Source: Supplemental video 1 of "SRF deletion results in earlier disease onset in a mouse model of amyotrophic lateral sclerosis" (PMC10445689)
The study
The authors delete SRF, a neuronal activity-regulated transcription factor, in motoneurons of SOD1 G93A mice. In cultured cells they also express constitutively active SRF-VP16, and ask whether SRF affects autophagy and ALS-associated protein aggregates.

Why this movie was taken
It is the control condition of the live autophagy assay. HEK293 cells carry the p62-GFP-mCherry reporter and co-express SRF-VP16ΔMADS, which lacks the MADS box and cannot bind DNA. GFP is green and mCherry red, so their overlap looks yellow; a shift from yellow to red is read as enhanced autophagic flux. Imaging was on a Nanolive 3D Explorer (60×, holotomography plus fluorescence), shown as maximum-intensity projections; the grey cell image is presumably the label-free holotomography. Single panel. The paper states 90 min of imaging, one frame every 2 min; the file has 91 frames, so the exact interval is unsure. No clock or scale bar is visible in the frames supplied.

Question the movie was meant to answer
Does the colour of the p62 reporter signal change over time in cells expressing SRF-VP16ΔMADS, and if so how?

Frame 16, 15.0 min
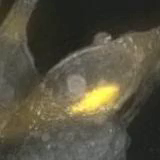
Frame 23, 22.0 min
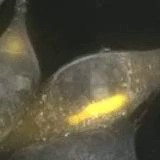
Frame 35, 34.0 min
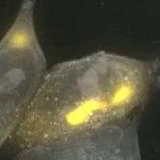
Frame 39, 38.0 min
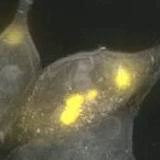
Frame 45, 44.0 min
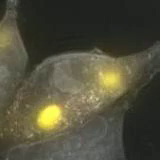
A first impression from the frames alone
A micron-scale p62 assembly stretches, necks, divides and rounds without losing GFP. Seen: the dual-positive body lengthens (20-28 min), thins at its middle (30-32), keeps a faint bridge (33-36) and separates by 37 min. The larger piece is a smooth oval by 43-44 min. Established: p62 forms condensates with ubiquitinated cargo, which are more often described growing or fusing than being divided. Inference: the cell may mechanically split a large condensate into smaller units, independently of autophagic degradation. Packed bodies separating or a 3D rotation could look alike, and saturation hides internal boundaries.

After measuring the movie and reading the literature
A p62 protein clump stretches and splits
In one filmed human cell, a large clump of the autophagy protein p62 appears to stretch along the nucleus, thin to a bridge and separate into two lasting clumps while staying yellow; what causes this was not tested.

In one cell, one large p62 body beside the nucleus lengthens into a rod and parts in two. This was seen once. Continuity of material, true 3D shape and the force involved could not be tested.

The body grows from 36 by 16 px at frame 19 to 90 by 11 px at frame 32. A neck then deepens: ridge signal falls from 133 at frame 29 to 87-94 at 34-37 and 37 at 39, and does not recover by frame 45. The outer outline is single through frame 37 and double from 38. A small fragment from the bridge seems to rejoin the larger piece by frame 42, which rounds (aspect 2.4 to 1.33 by frame 44) but deforms again later. The pieces move apart, from about 45 px to 99 px, and persist to the end.

GFP is not visibly lost. The core is clipped, but the unclipped halo becomes greener relative to red, 0.68 to 0.92.

The simplest reading is a cohesive, deformable body that is stretched and broken. Several results weigh against certainty. A small lobe was already distinct at frames 17-21, at the end that later grows. Yellow signal rose 88% by frame 32, so mass was not shown to be constant. The nucleoli rearrange at the same time, so the nucleus rolls or deforms. My volume test against tilt failed: a simulated tilted rod behaves similarly. Bodies that joined and then pulled apart remain a serious rival; tilt may explain part of the lengthening, though not the neck and separation.

Repetition is 0 of 3 other movies, and only Video 2 has the p62 reporter; its core shrinks without splitting, by eye.

The paper shows the elongated body in Figure 8B at 60 min and discusses only constant colour. By eye it matches frames 29-31, so frames are probably 2 min apart and the break falls near 74 min. The break is not in the figure or in the text read, and the supplement search returned no live p62 imaging.

The nearest paper, on EB1-mutant aggresomes, describes ribbons that never detach. p62 bodies are reported to fuse, and stress granules to split. What is left as new is one p62 body that appears to divide: a new case of a known behaviour, after ten limited searches. FRAP across the bridge, unsaturated 3D imaging and nocodazole in many cells would decide it.

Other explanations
1. Several bodies joined or packed that then pull apart (about 28%). For: the distinct lobe at frames 17-21, rising signal as though material joins, clipped core and blur that hide boundaries. Against: gradual thinning and one smooth outline at frames 23-32. The left lobe joining first and the break falling elsewhere would also fit a fusing, then dividing, body.
2. Tilt of a rod as the nucleus rolls, as the only cause (about 8%). For: nucleoli go from one round plus one small body (7-13) to a bar (24-34) and back to two (60); a simulated rigid rod at 65-75 degrees gives 29-44 px length with a disk volume within about 40% of the flat rod, and real volumes vary as much (2898-4681 px3). Against: tilt makes no local neck or independently rounding pieces. May contribute to early lengthening.
3. Centrosome separation pulling an aggresome apart: a mechanism within the main reading, about 10%, untested. No mitosis by frame 91; published aggresomes stay with one centrosome.
4. Focus, display or splice artefact (about 4%): no frame jump at the break; focus does affect the smaller piece afterwards.

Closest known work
Nearest: PMC1090566 (opened), EB1-deltaN2-GFP aggresomes in COS-7: cohesive juxtanuclear bodies with microtubule-dependent ribbon-like extensions that 'were never seen to fully detach'. Same: body drawn into a ribbon. Left as new: a p62 body whose piece separates and persists (1 event).
PMC7782522 (opened): GFP-p62 bodies are spherical, move, occasionally fuse, and are low-liquidity gels; fusion rather than division.
PMC9945626 (opened): p62 FRAP half time about 12 min alone, 2 min with Smurf1; introduction lists deformation and fission as general condensate properties.
PMC7779554 (opened): review citing splitting of large stress granules during disassembly.
PMC1750924 (opened): aggresomes, also in HEK293, stay with one spindle pole in mitosis.
PMC8534064 (opened): mitotic p62 bodies assemble and disassemble.
PMC13270050, PMC9178044, PMC7561473 (opened by word search only): no splitting of p62 bodies or aggresomes in the passages returned.

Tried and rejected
- Constant-volume test for stretching versus tilt: not usable, since a simulated tilted rod passes too.
- Integrated yellow as mass: clipped core, and the total roughly doubles.
- Same event in other movies: none; no matching condition. Automatic mask failed on Video 2.
- Splice or duplicate at the break: none.
- Computed registration to Figure 8B: figure files not in the sandbox, match by eye only.

